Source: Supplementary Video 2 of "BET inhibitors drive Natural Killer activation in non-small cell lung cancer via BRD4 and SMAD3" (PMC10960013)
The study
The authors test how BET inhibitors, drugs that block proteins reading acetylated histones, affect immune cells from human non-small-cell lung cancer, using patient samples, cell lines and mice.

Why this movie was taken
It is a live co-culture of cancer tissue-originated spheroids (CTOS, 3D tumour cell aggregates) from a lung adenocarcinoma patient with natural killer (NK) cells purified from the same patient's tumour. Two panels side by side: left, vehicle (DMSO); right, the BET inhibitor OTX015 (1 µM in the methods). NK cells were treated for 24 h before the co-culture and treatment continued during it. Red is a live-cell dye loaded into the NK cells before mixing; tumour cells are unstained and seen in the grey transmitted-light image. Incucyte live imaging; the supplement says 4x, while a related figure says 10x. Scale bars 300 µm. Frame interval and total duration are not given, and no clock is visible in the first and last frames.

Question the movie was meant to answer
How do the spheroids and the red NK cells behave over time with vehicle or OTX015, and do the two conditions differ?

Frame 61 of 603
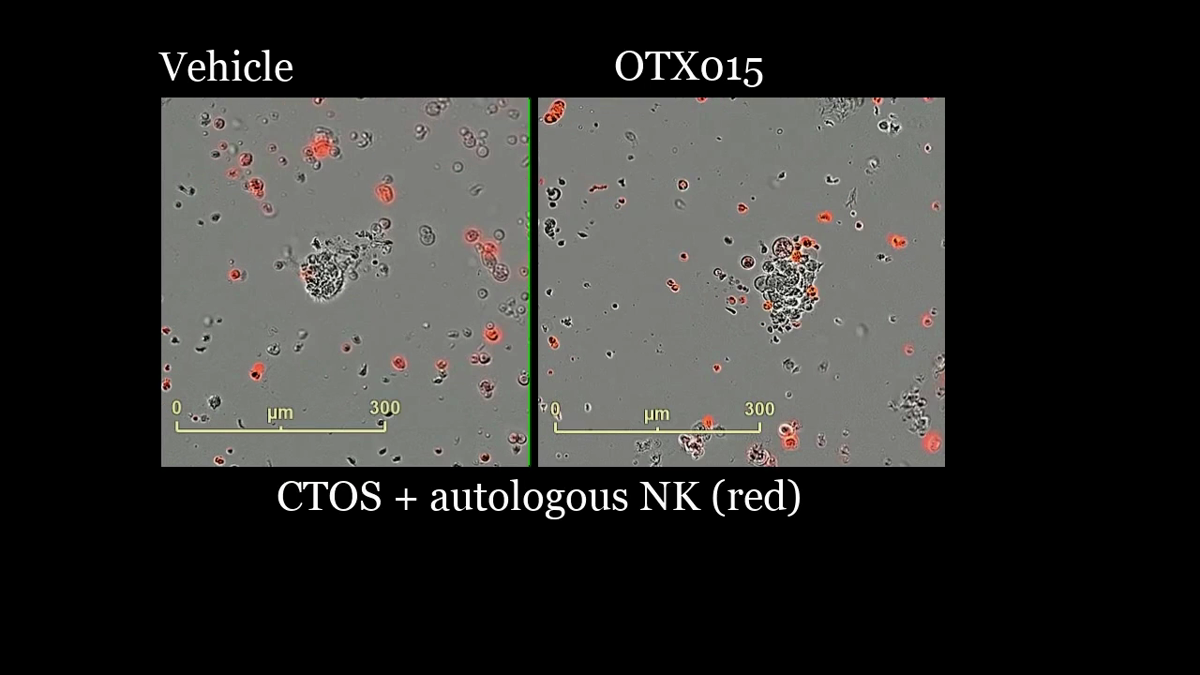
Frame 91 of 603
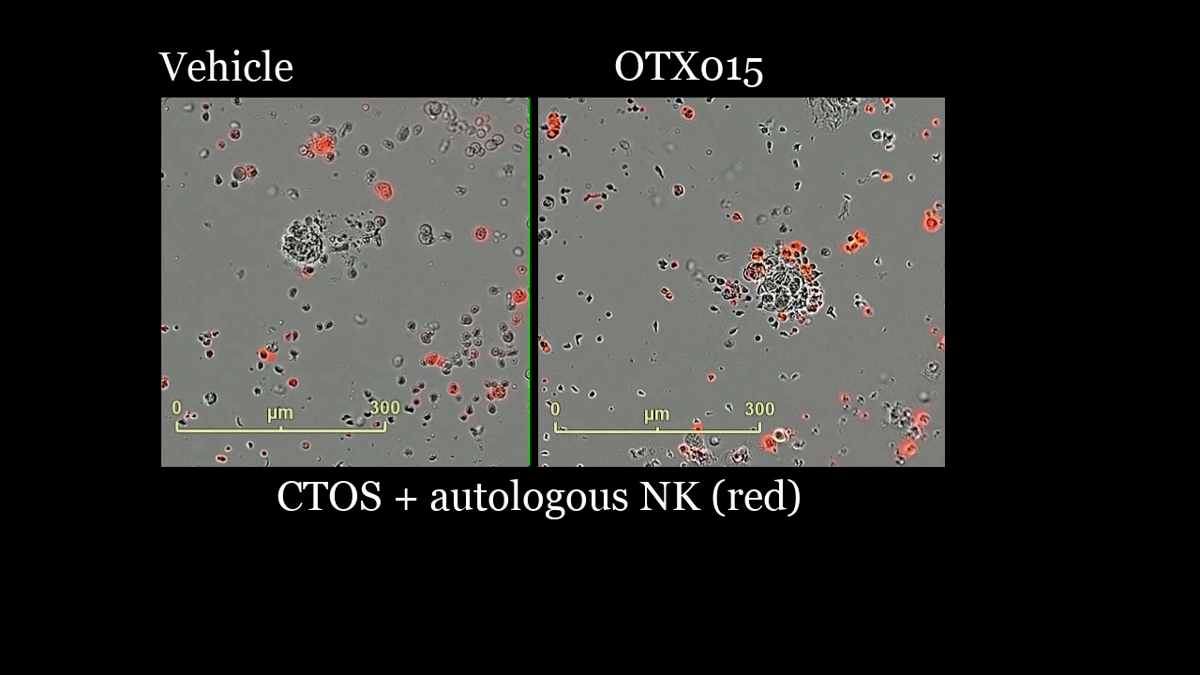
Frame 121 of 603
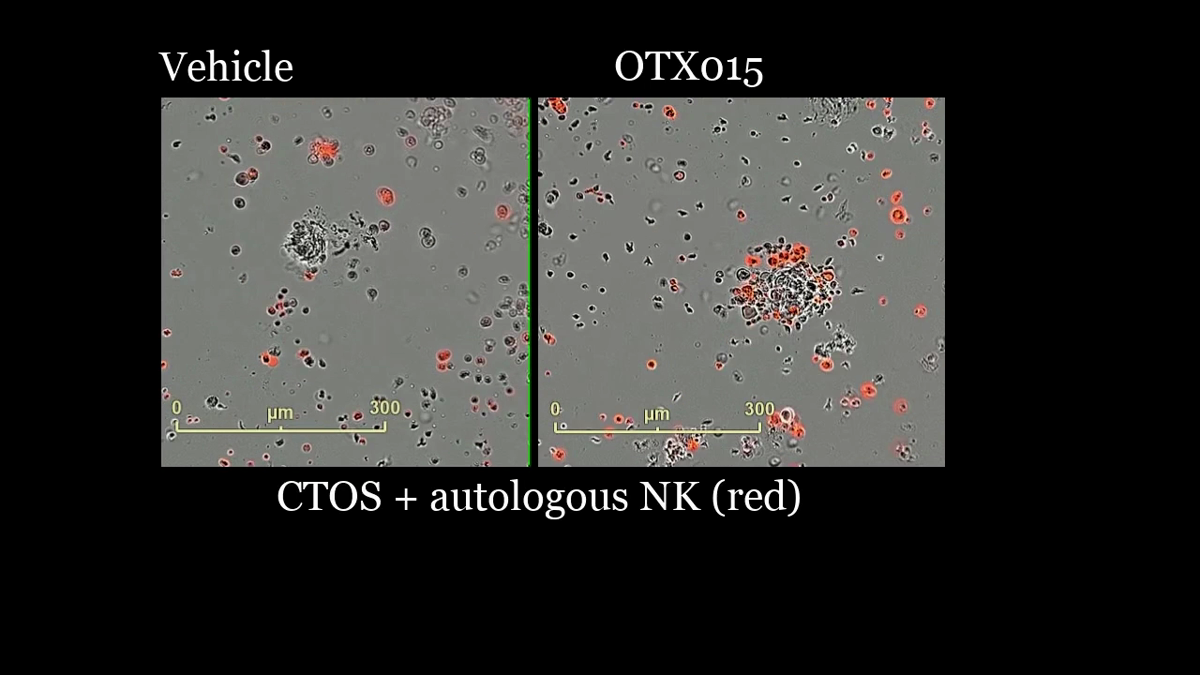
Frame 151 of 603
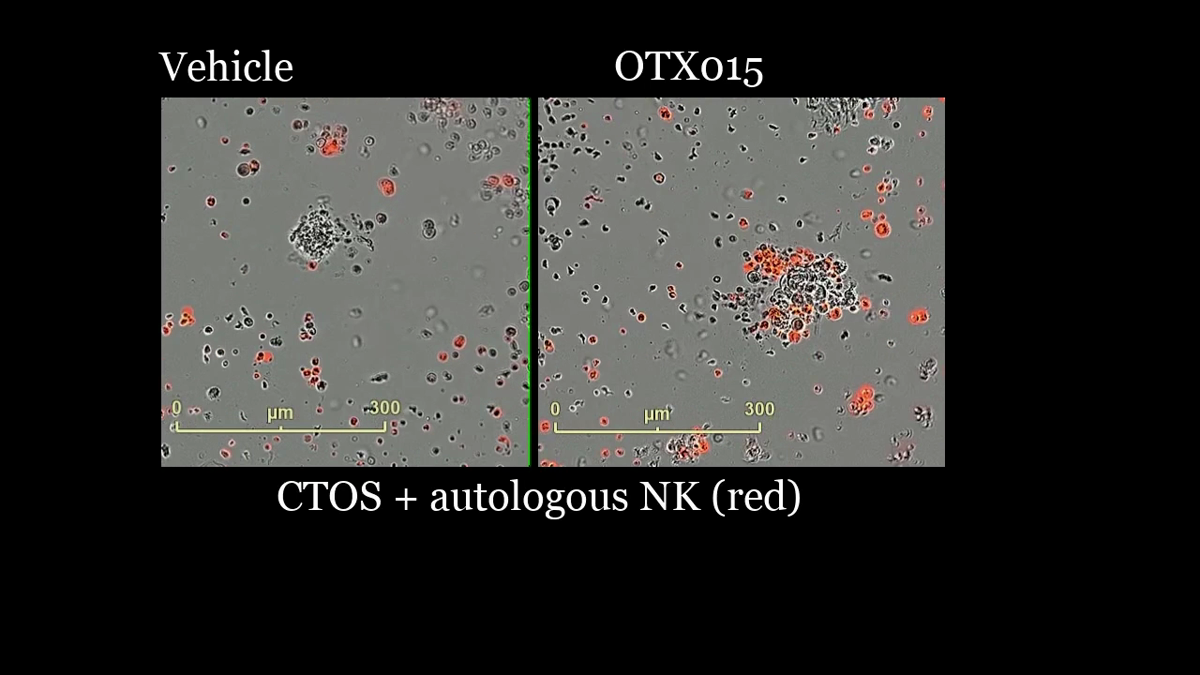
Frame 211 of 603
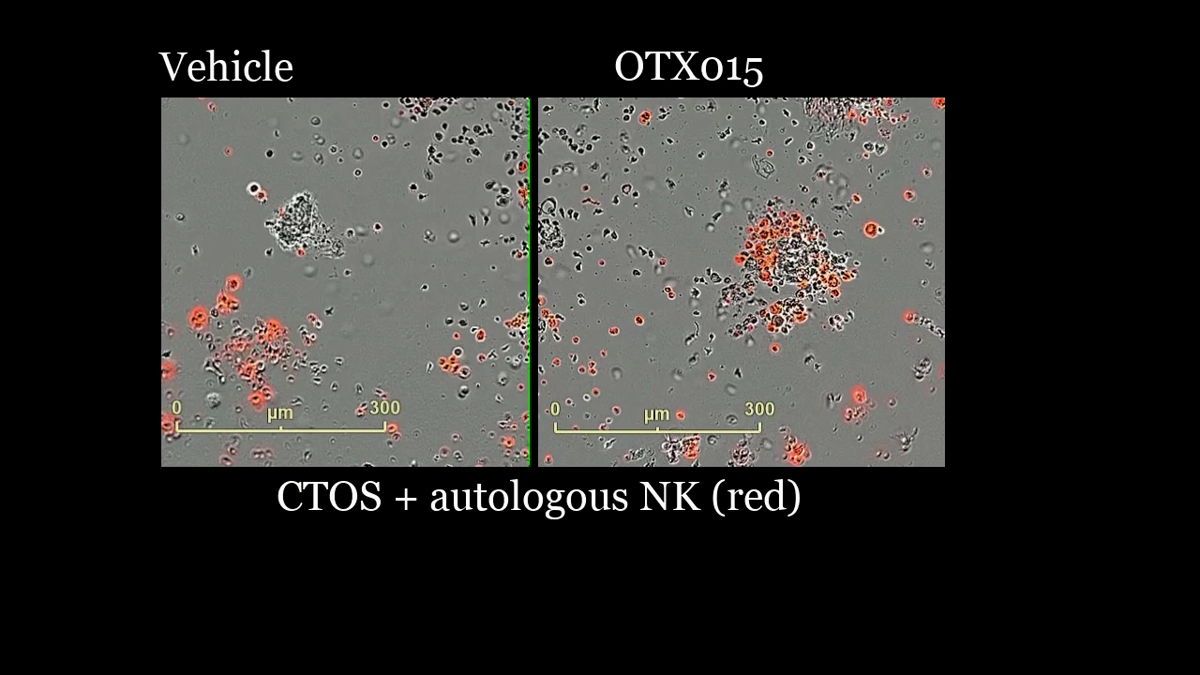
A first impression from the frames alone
NK accumulation builds up like a swarm, then plateaus, in OTX015 only. Seen: a few labelled cells on one side of the tumour become multiple contacts (61), a dense row (121), two packed groups (151) and a patch over about half the tumour (211). By the earlier measurement, the share of label near the tumour climbs to about half by 211, then stays high without rising further. In vehicle it stays very low although labelled cells are plentiful. New cells seem to join sites already occupied. Established: cytotoxic lymphocytes can recruit others with chemokines and adhere to one another. Inference: the drug may promote self-reinforcing recruitment or retention, not simply better killing per contact. A larger, stickier starting spheroid that was already touched at frame 1 could produce the same result.

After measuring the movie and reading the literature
Killer cells coat treated tumour; swarming unproven
In one drug-treated well, labelled natural killer cells gather on the tumour clump and then partly fall away while the one untreated clump stays almost bare, which the paper already plots; whether cells on the tumour recruit the next ones cannot be told from this movie.

The question is whether natural killer (NK) cells given a BET inhibitor gather on a patient's tumour clump in a self-reinforcing way, as T cells can. The decisive tests, following cells minute by minute around size-matched clumps and blocking receptors, cannot be run on this film. It holds 21 real images of one main tumour per condition.

What is seen is clear. Around the one treated tumour, label within about 100 um rises, unevenly, from 226 to 2600 pixels over ten images, or 13% to 53% of all label in view. Around the one vehicle tumour it never exceeds 15%. The treated tumour beats the 95th percentile of random places in 20 of 21 images, the vehicle tumour in none.

Two parts of the first description need correcting. The plateau is a peak and then a loss of a third, as the tumour moves off and leaves a block of NK cells behind. And the vehicle field held 1.4 to 2.4 times less label away from the tumour at frames 91-181, though supply was similar before. Correcting for background leaves the contrast.

Self-reinforcement cannot be told either way. Over the rise, straight, exponential and logistic curves tie; over all images a logistic does better than simple saturation, which feedback or growing supply would both give. Sectors already rich in NK cells did not gain more, matching random arrival, but a half-preferential mixture fits as well, and even purely preferential arrival overlaps if cells move a lot. Occupied sectors do persist in 12 of 20 steps, mostly late. The treated tumour was also larger, looser and touched from the start.

No other movie repeats an OTX015-only build-up: 0 of 3. In Video 4 both NK-92 panels are coated, with higher vehicle cover in 13 of 13 sampled images, which runs against the paper's average for that cell line.

The paper already plots the core result: Fig. 2C shows NK-tumour complexes climbing and slowing with OTX015, low with vehicle, in three co-cultures from one patient. With NK-92, levelling occurs in both arms, so that shape is not a drug signature. I did not open the plots of Supplementary Fig. 3, whose panel N gives tumour volume in two more patients. The nearest known swarm is in T cells (PMC7669268).

Best guess, inferred at about even odds: ordinary encounter plus longer holding in the treated well. Nothing substantial remains as new.

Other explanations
1. Spheroid and position differences between two single wells, about 25% as main cause. For: larger, looser, pre-touched treated tumour; vehicle spheroid is compact and drifts up away from the NK band; local supply was lower in vehicle at frames 91-181. Against: Fig. 2C contrast in n=3 co-cultures. Missing test: size-matched spheroids.
2. NK-NK clustering, about 12%. For: vehicle makes off-tumour groups (827 px in a 30 px disc at frame 211) and OTX015 leaves an off-tumour block; occupied sectors persist late. Against: in vehicle it does not coat the tumour.
3. Self-reinforcing recruitment (swarm), about 8%. For: known in T cells (PMC7669268); logistic shape over 21 images. Against: over the rise, linear, exponential and logistic tie (AICc 93.7, 93.4, 93.7; the logistic has the smallest residual, but 8 points cannot pay for its extra parameter); no excess gain in occupied sectors; OTX015 lowers inflammatory and cytokine genes in NK-92. Not excluded: a mixture, or even pure preferential arrival with high movement and turnover. Missing tests: directed approach paths, receptor blocking.
4. Focus or dye artefact, about 3%. The contrast survives three thresholds and is plain by eye.

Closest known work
Nearest for the observation: PMC10960013 (source, opened in passages and figures); same contrast in Fig. 2C. Nothing substantial is left as new; the late partial loss is a detail of one tumour.
Nearest for the interpretation: PMC7669268 (opened in passages); T cells swarm at tumour masses through CCL3/CCL4 and CCR5 feedback. Same: accumulation at a tumour. Differs: T cells, in collagen matrix, with tracking and receptor blocking, none available here.
PMC5225448 (opened in passages): NK cells in IL-2 cluster with LFA-1 at NK-NK contacts. Differs: microwells, no tumour, no BET drug.
PMC7953504 (opened in passages): BET inhibition lowers NK cytokine output and JQ1 inhibits tumour killing. Differs: blood NK cells, no spheroid, opposite on killing.
PMC3945532 and PMC6417026 (search abstracts only): IL-2 NK contact dynamics; T and NK infiltration of tumour spheroids. No BET drug.

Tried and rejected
Single-cell tracking: impossible with 21 images. Growth law over 8 images: undecided; over 21 images a logistic is favoured over a saturating exponential, which rising supply also explains. Sector test: low power; the simulated positive control separates from random only when cells stay put. It uses hand-placed OTX015 centres and assumes no tumour rotation. Automatic vehicle tracking was pulled towards debris early and was replaced by hand-placed centres. Fixed discs on other aggregates are only a guide, as these move: OTX015 bottom 0-839 px (partly under the scale bar), OTX015 top 31-260, vehicle top right 0-102, empty OTX015 area 0-111. Clock time is absent, so frames cannot be matched to Fig. 2C hours. Correction to my first version: supply outside the tumour was not lower in vehicle at frame 61, and I made eight searches, not ten.

